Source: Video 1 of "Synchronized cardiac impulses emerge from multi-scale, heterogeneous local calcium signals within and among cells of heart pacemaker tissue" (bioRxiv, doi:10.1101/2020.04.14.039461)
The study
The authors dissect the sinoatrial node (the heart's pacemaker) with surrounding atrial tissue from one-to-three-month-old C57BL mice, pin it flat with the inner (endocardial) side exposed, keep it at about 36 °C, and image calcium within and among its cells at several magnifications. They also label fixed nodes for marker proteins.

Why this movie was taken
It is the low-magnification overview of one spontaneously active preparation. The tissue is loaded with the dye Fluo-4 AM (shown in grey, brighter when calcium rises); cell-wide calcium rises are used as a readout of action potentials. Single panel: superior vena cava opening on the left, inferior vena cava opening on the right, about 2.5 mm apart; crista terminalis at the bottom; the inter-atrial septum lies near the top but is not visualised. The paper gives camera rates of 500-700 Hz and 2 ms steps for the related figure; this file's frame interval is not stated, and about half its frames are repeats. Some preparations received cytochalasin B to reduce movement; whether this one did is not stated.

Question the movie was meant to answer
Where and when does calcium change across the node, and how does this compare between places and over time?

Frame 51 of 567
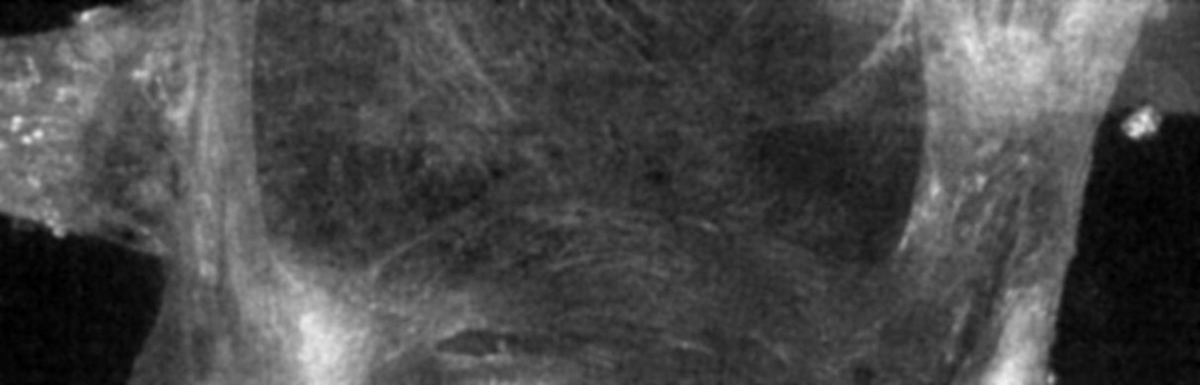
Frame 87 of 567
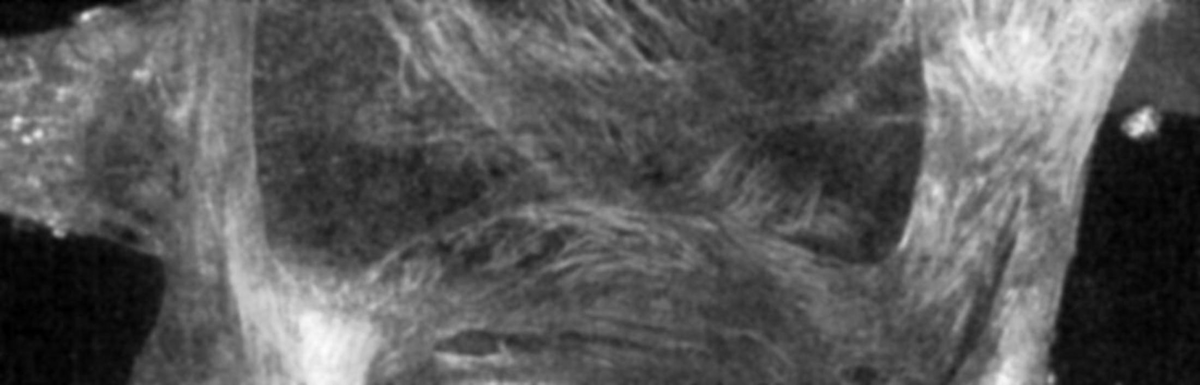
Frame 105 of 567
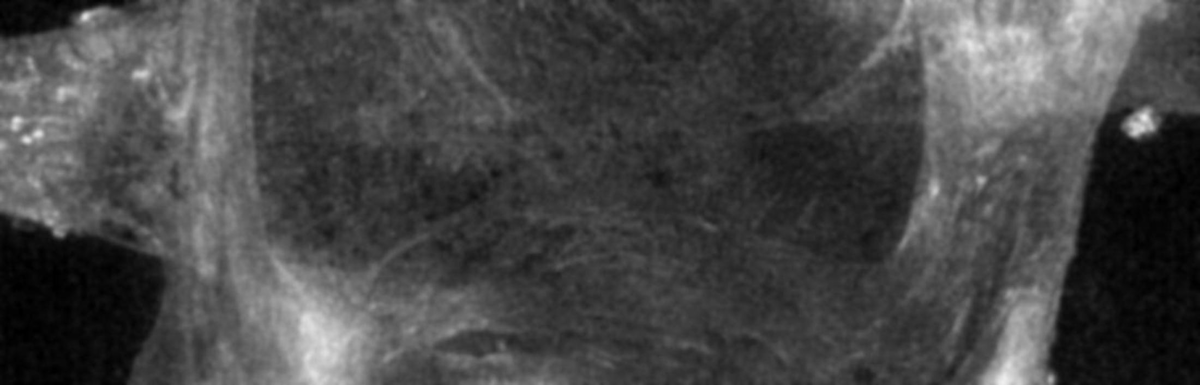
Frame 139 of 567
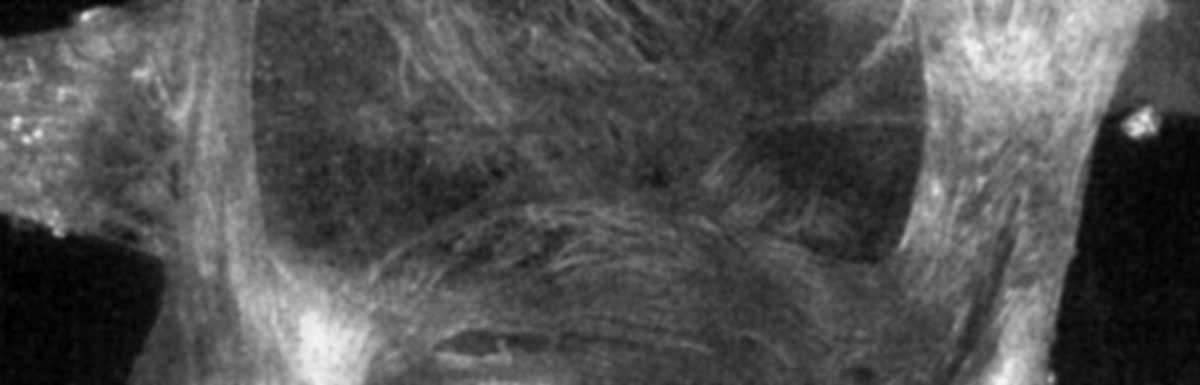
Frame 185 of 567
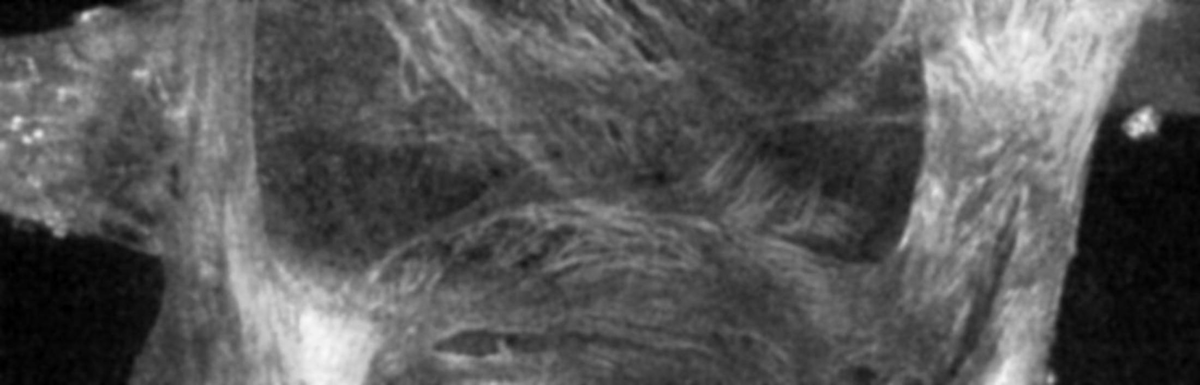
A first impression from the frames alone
The septum progressively loses step with the crista while the pacemaker lead and crista-to-inferior-wall conduction stay nearly constant. Seen: the septal bundle's half-rise fell 0.1 frame after the superior crista on beat 1, about 1 on beat 4, about 2 on beat 7, about 3 on beat 9 and 3.7 on beat 11, roughly 7% of a 51-frame cycle. Frame 372 shows it directly: the crista and crista-side strands are already active while the diagonal bundle is only faintly up. The delay from crista to inferior wall holds at about three frames throughout, so a global timing error cannot explain the drift. Inference: a superior or septal exit from the node is weakening beat by beat, or the septum has its own weakly coupled pacemaker with a slightly longer period, which slips in phase until crista-driven excitation captures it. The first predicts progressive slowing. The second predicts a nearly linear slip that then locks; the small step between the last two beats hints at locking but does not show it. Repeated frames limit single-beat precision, so the trend is stronger than any one value.

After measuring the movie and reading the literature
Septal muscle falls behind and reverses activation direction
Over eleven spontaneous beats of one mouse pacemaker preparation, the muscle bundle leading to the septum fires about 7 ms later relative to the rest of the atrium, and the end that fires first changes from the septal end (beats 1-7) to the crista end (beats 8-11), while the crista and inferior wall keep their timing.

What is untested comes first. No cause can be established from these files: the recording lasts eleven beats, shows calcium rather than voltage, and omits the septum and left atrium. The one other movie that could show the effect, Video 2, does not (0 of 1).

The drift itself is real. Against the superior crista, the top of the diagonal septal bundle reaches half-rise at 0.5 frame on beat 1 and 4.0 on beat 11, a slope of about 0.4 frame per beat at every threshold, while the crista strands, right crista and inferior-vena-cava wall stay within 0.04. The delay grew in 9 of 10 steps. The upper vena-cava wall shares image rows with the septum, so row-by-row exposure cannot explain it. At about 2 ms per frame, inferred from Fig 3C, the slip is about 7 ms in one second.

The order of firing within the bundle also changes, which the first reader missed. The septal end is first in 7 of 11 beats (1-7) and the crista end in 4 of 11 (8-11), passing through near-simultaneity. The late differences are below one frame. Septal amplitude and upstroke show no trend, so I infer that the bundle's input changes: a superior or septal input arrives later and the crista junction takes over.

A slowing exit from the node is the simplest cause (about 48%). A septal pacemaker with a 0.8% longer period remains possible (about 22-25%): the linear fit beats a sigmoid, but steps are uneven and the first three beats flat. A hidden change at the source (about 18%) gains weight from a result against the lead: the pacemaker spot's lead over the crista is noisy and grows from about 4.6 to 5.7 frames, so it is not strictly constant. Two shortened cycles shared by septum and crista might have decided between these, but lamp flicker suggests lost frames there, and I do not use them.

Video 2 covers part of the same preparation; the lower septal bundle leads the bottom strands by a constant delay for 15 beats. The drift is therefore not a constant feature of this preparation, with the caveat that only the least-drifting end is in view.

The passages and figures I read (Figs 3, 4, 15, 16) do not report it. Fig 3B resembles the early beats and Fig 15A the late ones, printed without comment. The nearest paper I opened, PMC6981137, shows sequential beats of failing intranodal conduction in drugged human nodes. New here is a spontaneous, septum-only drift with reversed order, in one mouse preparation. I call it a new case of a known kind.

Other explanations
1. Independent, weakly coupled septal, superior or left-atrial pacemaker with a period about 0.8% longer, slipping. FOR: near-linear mean slip, septal-end-first early beats, linear fit preferred to sigmoid. AGAINST: uneven steps (+0.07, +0.05, +0.74, +0.37, -0.16, +1.01, +0.48, +0.40, +0.27, +0.25 frames), flat beats 1-3, no drift in Video 2. The septum also shortened with the crista at the 46-frame interval; if that interval is real this rival is nearly refuted, but lost frames are likely there, so I count it as undecided. About 25%.
2. Hidden shift of the leading site in depth or outside the field. FOR: leader lead over the crista grows from about 4.6 to 5.7 frames between beats 1-3 and 9-11. AGAINST: the same small spot leads all 11 beats, and a 1-frame change does not account for 3.5 frames in the septum. About 18%.
3. Slowed conduction inside the septal bundle. AGAINST: unchanged upstroke and amplitude, and the end that drifts most was first active early on. About 4%.
4. Timing, exposure, codec, motion or repeated-frame artefact. AGAINST: same-row IVC control flat, all thresholds agree, visible in raw frames, flicker phase uniform across rows. About 5%.

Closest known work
Nearest, PMC6981137 (opened by passages): human node under sodium-channel block; four sequential beats with gradually falling intranodal conduction, rising conduction time and exit block. Same: beat-by-beat slowing of the node's output. Left as new here: spontaneous, mouse, confined to the septal sector, with crista and IVC delays flat and the bundle's firing order reversing (1 recording, 11 beats).
PMC10760897 (opened by passages): human model and maps; preferred exit route shifts with adenosine or reduced sodium current; describes a septal block zone. Differs: shifts with dose, not spontaneous drift.
PMC7770336 (opened by passages): rat and human; two competing pacemaker sites tracked beat to beat that cluster rather than shift gradually. Differs: leading site moves; here the same spot leads 11 of 11.
PMC6698704 (opened by passages): calcium maps of the same type of mouse preparation; leading site shifts under optogenetic pacing.
PMC9665107 (published version of the source): could not be opened, so it is unchecked.
PMC5584965, PMC9703096 (seen in search only): exit-pathway and secondary-pacemaker models.

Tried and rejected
Repeated frames: none found. Drifting row exposure: rejected by the same-row IVC control. Threshold choice: no effect. Plateau or locking: sigmoid fit not better than linear. Short intervals as a test of a septal pacemaker: not used, because flicker suggests lost frames; the mean decay trace shows no single clear jump there, so the loss is not proven. Strictly constant pacemaker lead: rejected, it grows by about 1 frame. Thin strand right of the bundle, early at frames 518-523: inconsistent across beats. A second region near the leader (x 330-420, y 165-185) was too noisy to time.

